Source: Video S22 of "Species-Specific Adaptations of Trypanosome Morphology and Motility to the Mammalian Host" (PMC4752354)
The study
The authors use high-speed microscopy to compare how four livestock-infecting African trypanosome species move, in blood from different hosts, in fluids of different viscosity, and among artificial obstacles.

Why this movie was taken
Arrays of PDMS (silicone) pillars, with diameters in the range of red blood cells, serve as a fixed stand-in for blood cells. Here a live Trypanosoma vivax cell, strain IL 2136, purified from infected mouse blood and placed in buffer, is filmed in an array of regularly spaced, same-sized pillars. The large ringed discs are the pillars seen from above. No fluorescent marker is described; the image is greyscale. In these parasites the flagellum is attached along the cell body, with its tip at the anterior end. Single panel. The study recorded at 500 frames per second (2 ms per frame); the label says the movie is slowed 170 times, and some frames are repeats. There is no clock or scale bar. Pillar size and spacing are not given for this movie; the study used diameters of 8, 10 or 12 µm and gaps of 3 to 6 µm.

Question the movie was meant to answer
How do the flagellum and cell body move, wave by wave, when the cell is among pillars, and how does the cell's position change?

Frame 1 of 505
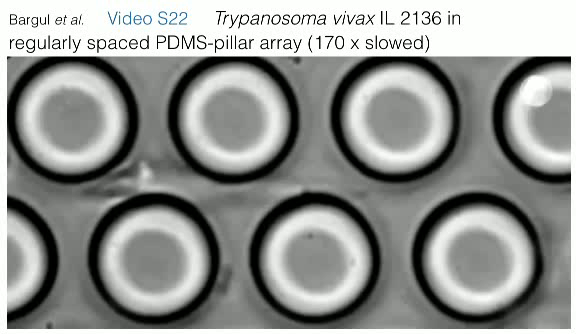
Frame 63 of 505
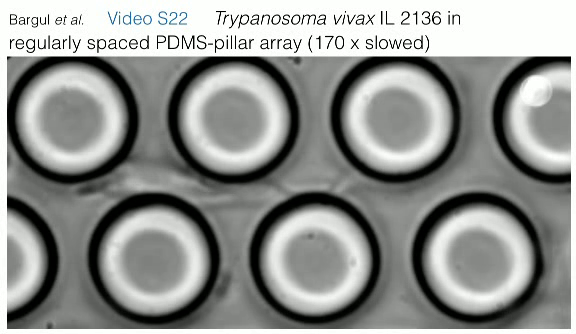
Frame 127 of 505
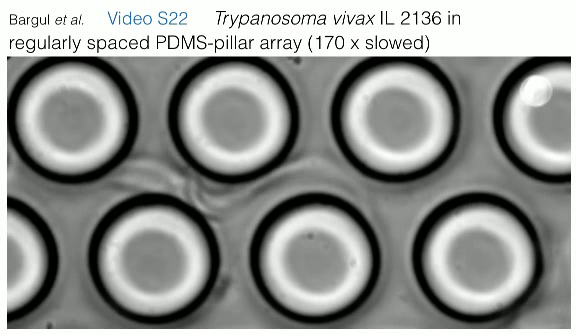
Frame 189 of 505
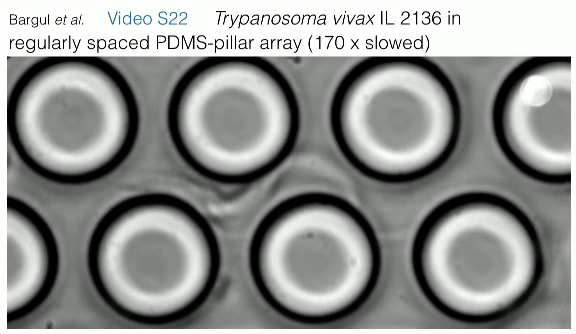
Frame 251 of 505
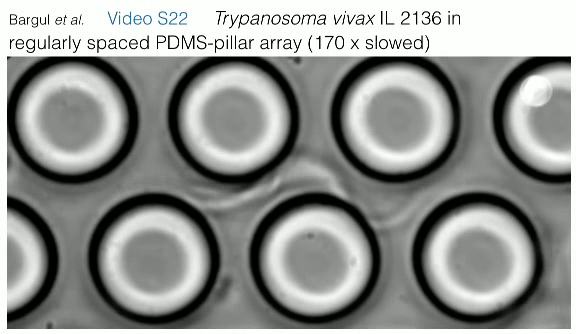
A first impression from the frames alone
The cell seems to switch between slip, grip and slip within about two beats. Seen: until about frame 71 the bends move rearward past the pillars. The slanted anterior segments move by roughly 0.15 pillar spacing and the bright rear bend by about 0.1, while the rear end hardly moves. From about 80 to 340 the bends stay close to their pillars and the body slides forward about 0.8 spacing. After about 345 the bends again drift rearward and the body does not advance. The opening therefore resembles the final stall, which the notes treat separately. Inference: tip-to-base waves run throughout, but propulsion is gated by whether bends engage pillars, giving two modes rather than one average speed. A non-uniform beat could produce the same sequence without any mechanical gating.

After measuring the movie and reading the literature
Parasite slips, glides, then slips between silicone pillars
In one filmed cell, over about a tenth of a second, a trypanosome beats almost on the spot, then glides about four-fifths of a pillar spacing, then beats on the spot again; why it does so was not shown here, and the source paper already says that swimmers slow or halt when their beat leaves the plane of the pillars.

The decisive test, slip per wave in many cells with and without pillars, cannot be run on these movies. A proxy for the beat leaving the pillar plane, image sharpness, was not significantly linked to speed. The movement is confirmed; its cause is untested.

A trypanosome moves by waves that start at the flagellar tip and run back along the body. Among pillars such a wave can slide backward past them, or brace against them and drive the cell forward. The first reader saw slip, grip, slip.

In one cell of one, the sequence is there. The file holds about 48 distinct exposures and then a frozen ending, so it lasts about 96 ms. The pillars do not drift. For the first eight exposures the rear does not advance while bends move rearward by 0.08 to 0.19 of a pillar pitch. From exposure 8 to 33 the rear advances 0.75-0.83 of a pitch. Then it stops or retreats slightly while a body bend drifts rearward. Two corrections apply. During the advance only the main arch keeps its place, and front crossings still move rearward. Speed within the advance is also uneven, partly because the rear fades and the tracker jumps.

The advance starts when the flagellum, which had dipped onto the top of a lower pillar, lifts into an arch around it. If the array is the paper's 8/3 um type, the cell then moves at about 175 um/s, far faster than this strain in blood. This suits bracing, but contact, force and depth were not measured.

Two modes are not shown. At 14 Hz, the strain's rate in blood, the clip covers about 1.3 beats, so the phases may be parts of one beat. The shape may recur after about 70 ms, but weakly. Stop-and-go also occurs without pillars, in one tracked cell in blood (S10), though its locking to the beat is mixed. In the S20 array one swimmer slows and runs, but its second slowing overlaps another cell. No movie gives a clean repeat.

The idea is already in the source. The S20 caption says swimmers slow or halt when the tip leaves the plane of the pillars, and this movie's caption credits registration with the pillars for high speed. Figure 6 plots speed varying from beat to beat at constant frequency; Figure 8 gives only maximum speeds in arrays. Work on T. brucei and C. elegans shows the same matching principle. What remains new is a millisecond-scale trace of one cell.

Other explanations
1. Beat-phase modulation with no gating by pillars (about 40%). For: the shape at exposures 0-8 seems to recur one pitch ahead about 70 ms later, one 14 Hz beat (single-exposure r up to 0.59). In S10, 41% of 29 ms windows have forward speed below 5 um/s and 20% above 30 um/s, and 12-16 Hz holds 25% of velocity power against 16% for shuffled data. Against: the recurrence averages only r = 0.27 and its lag changes with the assumed shift (exposures 36 to 46); S10's strongest velocity peaks are at 8-9 Hz and its autocorrelation at one beat is only about 0.05, so beat locking is not shown; shuffling is also a lenient null for smoothed velocity. S10 speeds do not approach the array speed.
2. Two truly discrete modes, bimodal slip (about 7%). For: sharp slope changes near exposures 8 and 34. Against: 2 transitions in 1 cell cannot show it, and speed within the advance varies widely.
3. Tracking, focus or video artefact (about 3%). Against: rear edge, bends and front all change and pillars are static.
4. Beat reversal or pause during slip: no sign; followed bends move rearward in both slip phases.

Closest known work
Nearest: PMC4752354 (source, opened in passages): same cell, same explanation in captions. What is left as new is only the exposure-by-exposure trace of 1 cell. PMC3499580 (opened in passages): T. brucei in pillars reaches top speed only when wavelength and amplitude match the spacing, pillars act periodically on opposite sides, and each stroke gives a discrete translocation; different species, no slip per phase in the passages read. PMC2430527 (opened in passages): C. elegans among posts swims ten times faster with minimal slip when wavelength matches spacing; different organism, averaged over cycles.

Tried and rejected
Contrast and sharpness as a proxy for leaving the plane: no significant link with speed, so my first, by-eye claim that the rear is crisper in the fast phase is withdrawn as evidence. Lattice-shift correlation as a beat clock: weak and dependent on the assumed shift. Beat locking in S10: mixed. Front-end tracking: unreliable, faint tip. First S10 tracker locked on the frame edge and was discarded; the second, seeded later, reads x only, with 7 of 104 points missing. S20 as a repeat: rejected as clean because of the second cell and unknown clock.

